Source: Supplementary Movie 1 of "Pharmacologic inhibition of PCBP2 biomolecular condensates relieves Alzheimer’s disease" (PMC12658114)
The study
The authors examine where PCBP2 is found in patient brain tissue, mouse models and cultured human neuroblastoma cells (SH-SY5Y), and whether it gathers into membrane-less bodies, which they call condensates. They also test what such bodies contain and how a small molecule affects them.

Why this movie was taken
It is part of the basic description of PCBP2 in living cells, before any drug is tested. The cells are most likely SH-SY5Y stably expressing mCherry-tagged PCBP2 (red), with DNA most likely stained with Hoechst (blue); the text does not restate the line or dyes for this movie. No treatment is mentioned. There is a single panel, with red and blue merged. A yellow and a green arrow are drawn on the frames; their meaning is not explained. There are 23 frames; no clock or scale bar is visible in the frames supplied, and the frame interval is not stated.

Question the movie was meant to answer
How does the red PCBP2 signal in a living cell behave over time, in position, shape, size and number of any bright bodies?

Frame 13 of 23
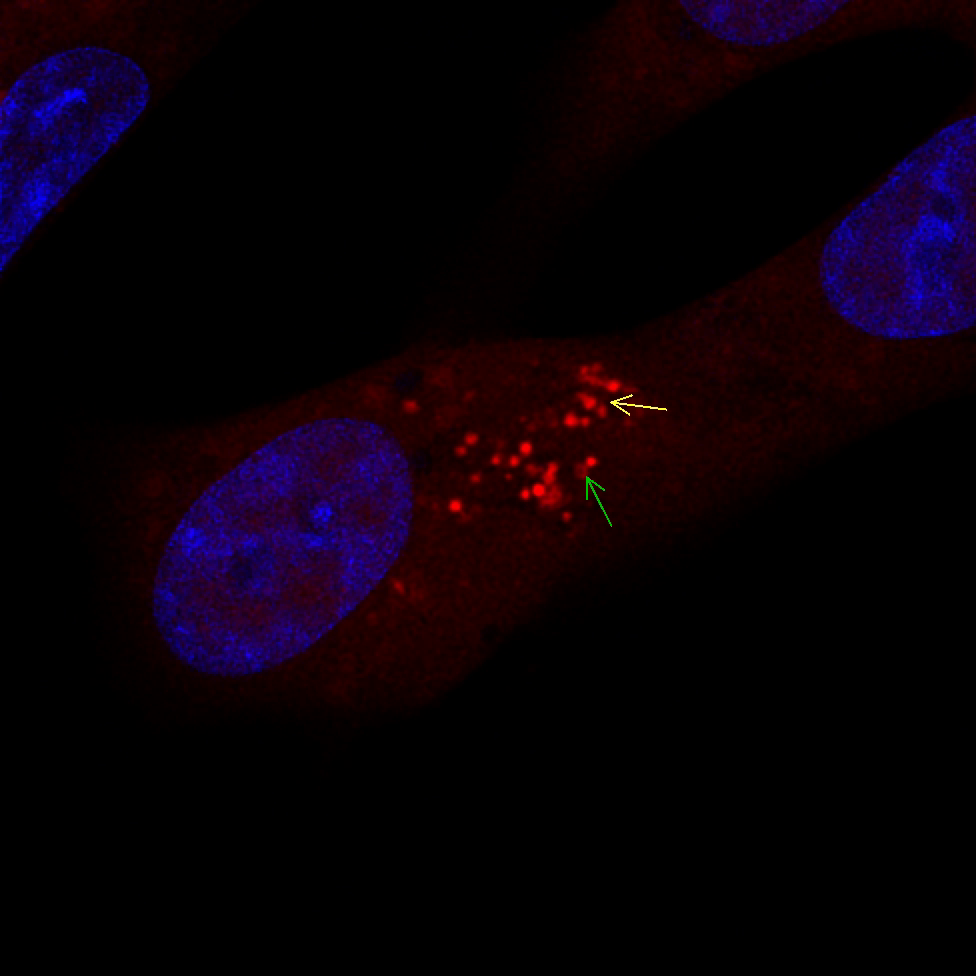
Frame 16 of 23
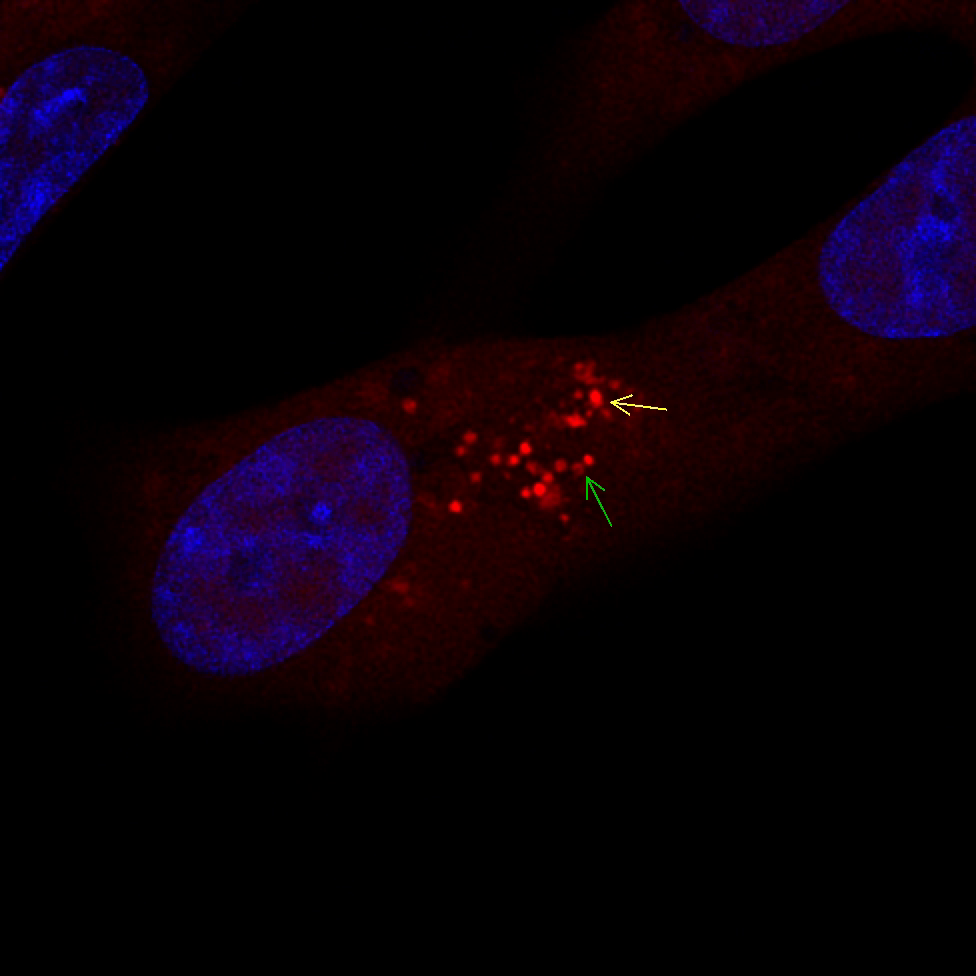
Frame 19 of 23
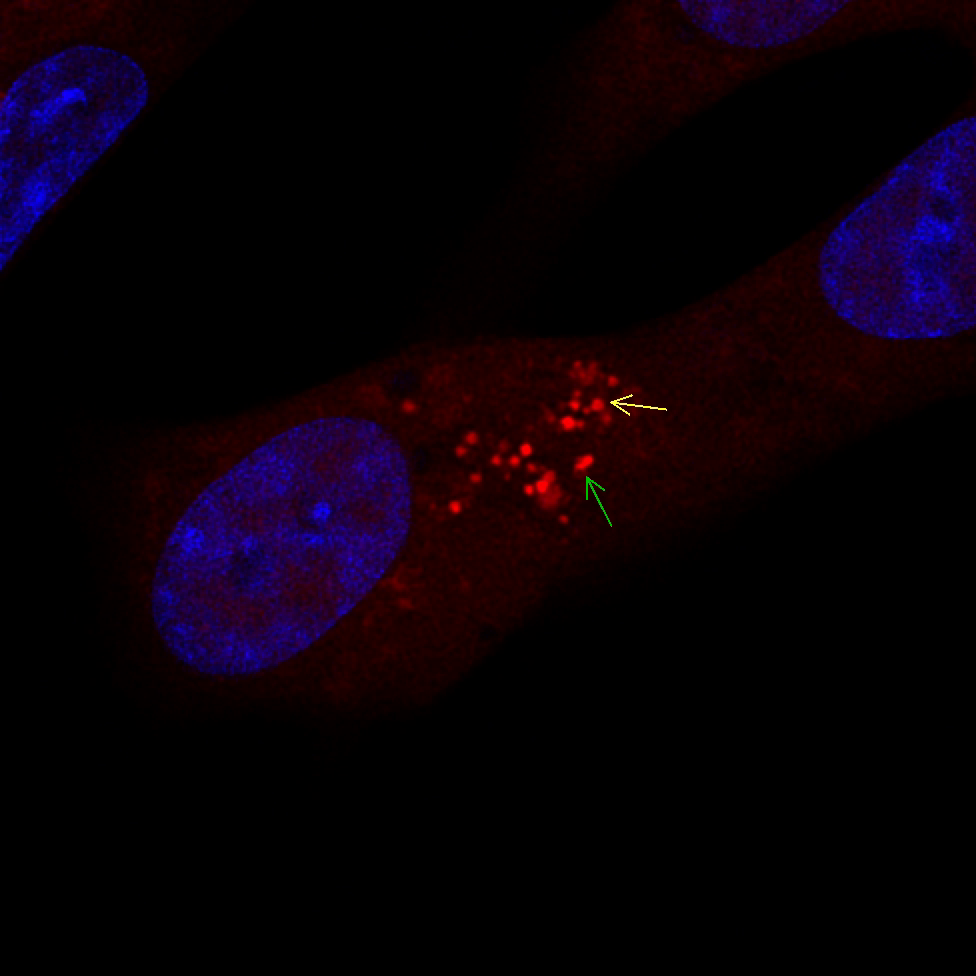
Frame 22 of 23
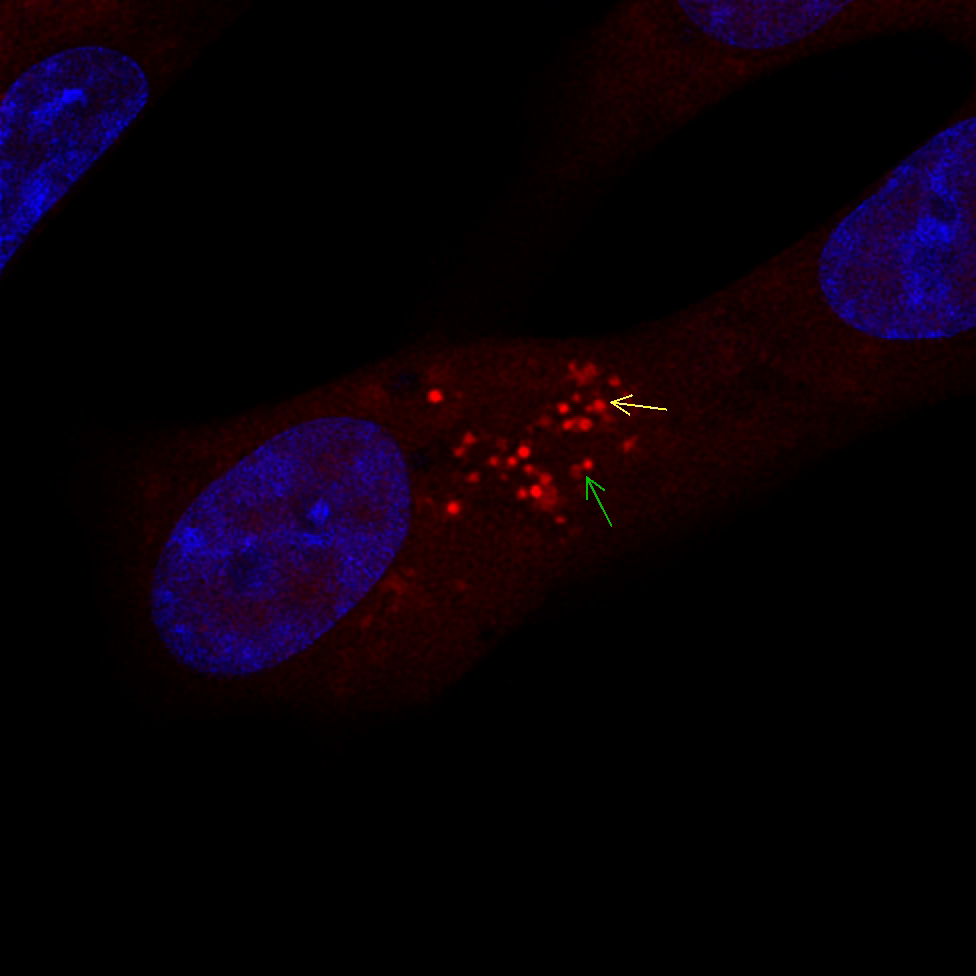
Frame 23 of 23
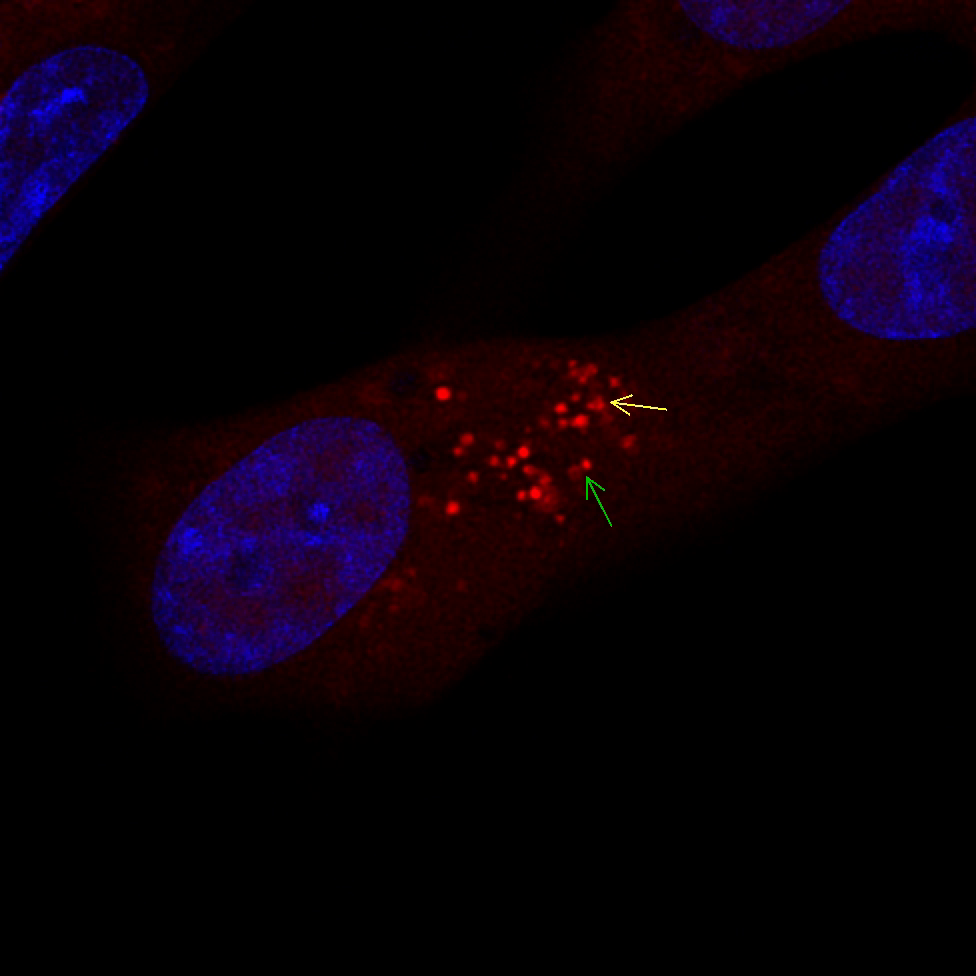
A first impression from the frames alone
One PCBP2 body makes a persistent outward run and seems to pass the green-arrow pair without lasting merger. Seen: a body separates from the central column, reaches the outer member of the pair (17-18), forms one waisted shape (19) and then one larger round spot (20). In frame 21 a separate body lies beyond the pair, and it is about two diameters farther out in frame 22. It barely moves in 23. The net path is roughly straight and runs along the cell's long axis, while most bodies jostle in place. Inference: directed transport, perhaps by riding on an organelle along microtubules, with a pass over or brief touch of the pair. Identity through frames 19-20 is not certain. An alternative is that the traveller fused and a different body left or came into focus.

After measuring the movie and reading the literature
Apparent PCBP2 droplet fusion comes apart again
In one cell, a bright PCBP2 spot leaves the central cluster, runs fairly straight along the cell, overlaps a pair of spots that the authors marked with an arrow, and a spot of about the same brightness then appears beyond the pair, so this one contact does not end in lasting fusion.

First, what could not be tested. There is no z-stack, photoconversion, drug control, organelle marker or clock, so identity through the overlap, mechanism and speed stay open. Everything below is one encounter by one body in one cell (1 of 1 measured).

The movie is presented as showing PCBP2 condensates fusing in living cells. I asked whether the body that approaches the green-arrow pair really merges with it.

A body separates from the central column at frames 13-14 and from frame 17 covers 67.6 pixels in five frames, nearly straight (0.96) and within about 6 degrees of the cell axis. Nine isolated bodies never exceeded 9.4 pixels in any five-frame window. Drift is small. It reaches the inner, dim member of the pair at frame 18 and the outer, bright one at 19-20, a correction to the first reader. A body stands beyond the pair in frame 21 and farther out in 22.

The light can be counted. The pair holds about 29.5 thousand units before, about 40.5 thousand in frames 18-20 and about 27 thousand after. The traveller holds 12.5-13.5 thousand before and 13.0 thousand on reappearing. In 135 windows on other bodies, none rose 30% and returned; but the largest was 29%, against 37% for the pair, so the match in timing and amount matters more than the rise. No unexplained compact body popped in during 22 intervals. Together these argue strongly against lasting fusion plus a newcomer from another depth.

Several measurements go the other way. The pair ends about 9% dimmer, its outer member loses about 14%, the traveller dims after frame 21, and Gaussian and template masses disagree with the apertures. Exchange, or fusion followed by splitting, therefore keeps about 20%. Pass-over and brief touch cannot be told apart.

A second body runs in frames 20-23. Two other joins that I picked by eye also look separate later, but they are not an exhaustive sample. Directed transport is the likeliest cause, by inference. The nearest known result I opened is RNA granules riding on lysosomes; granule fusion and fission are also known. Some bodies could be mCherry-filled lysosomes; FRAP, hexanediol and marker overlap argue against this for at least some.

The paper reports only 'dynamic fusion'. A reviewer had already called the video unconvincing for fusion and fission. The figures opened do not plot this event. Movie 2 cannot test it.

Conclusion: observation confirmed; no lasting merger in this one contact; carrier untested. Its value is mainly a caution about the movie's stated message.

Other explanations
1. Collision with exchange: the traveller fuses or stays, and the old outer member or a fragment leaves (about 20%). For: outer-member r5 mass falls from 12.4-13.4k (frames 14-17, already slowly declining) to 11.0k, and the pair ends about 9% lower. Against: the remnant (11.0k) is nearer the old outer body, and the leaver (9.2k) nearer the traveller (8.6-9.5k). Partial transfer cannot be excluded. Still no lasting merger.
2. Lasting fusion plus a newcomer from another depth (about 5%). For: the left body brightens at the same frames (148 to 228), so depth changes occur. Against: the pair loses about 12k in that very frame; 0 unexplained compact pop-ins in 22 intervals; corridor empty before.
3. Drift, focus jump, local flow or saturation (about 2%). Against: little drift, still neighbours, two isolated bodies flat in brightness, at most 8 saturated pixels in the pair.
4. What the bodies are: mCherry-rich lysosomes or autolysosomes rather than condensates (about 30%; compatible with all of the above). For: juxtanuclear cluster, runs, contact without lasting merger; mCherry resists acid and is released in lysosomes; Supplementary Fig 1h shows mCherry-PCBP2 as a doublet, cause unknown. Against: mCherry-only cells are more diffuse, FRAP recovers in 60 s, hexanediol loss and IDR deletion (text), partial overlap with P-body and stress-granule markers and with a BACE1 3'UTR probe. The FRAP examples look larger and rounder than the bodies tracked here (by eye). No lysosome marker was found in what I opened.

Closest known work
NEAREST OPENED: PMC6890474 (passages). G3BP1 RNA granules in U2OS cells and neurons ride on lysosomes along microtubules, blocked by nocodazole, with ANXA11 as tether. Same: directed runs of RNA-protein granules in cultured human cells. Differs: heat-shock G3BP1 granules with organelle markers, not PCBP2.
PMC10088059 (passages): P-bodies and stress granules undergo fusion and fission, with fission at ER tubules. Same: granules that join and part. Differs: not PCBP2, no long run in the passages read.
PMC10978804 (abstract only): P-body and stress-granule docking, DDX6-dependent; unlike granules.
PMC3931630 (passages): mCherry released from a lysosomal fusion protein stays with lysosomes; bears on rival 4.
PMC8943206 (abstract only): PCBP2 antagonises cGAS condensation; not motility.
LEFT AS NEW: one measured PCBP2 run and one arrow-marked contact that does not last, in the authors' own movie. Searches for PCBP2 motility returned no direct report, in the openly licensed part of PMC only; older P-body tracking papers may lie outside it.

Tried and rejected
Nearest-neighbour linking of all bodies mislinked in crowded clusters, so it was not used; nine isolated bodies were followed instead. Free Gaussian fits of the traveller gave masses of 26-27k in frames 15-16 and 21.7k to 13.5k in 21-22, which disagree with the apertures; in 15-16 neighbours leak in. They are reported as against. The single-body template fit gives 13.8-19.3k with pair scale falling to 0.77-0.90, so it supports an added body but does not measure its mass. Frame 21 fits badly (26.6) because the emerged body lies at the window edge. The light null uses a radius-14 circle, not the ellipse used for the pair, so it is approximate; its maximum (0.29) is close to the pair's 0.37. Movie 2 could not serve as a control. No speed is given.

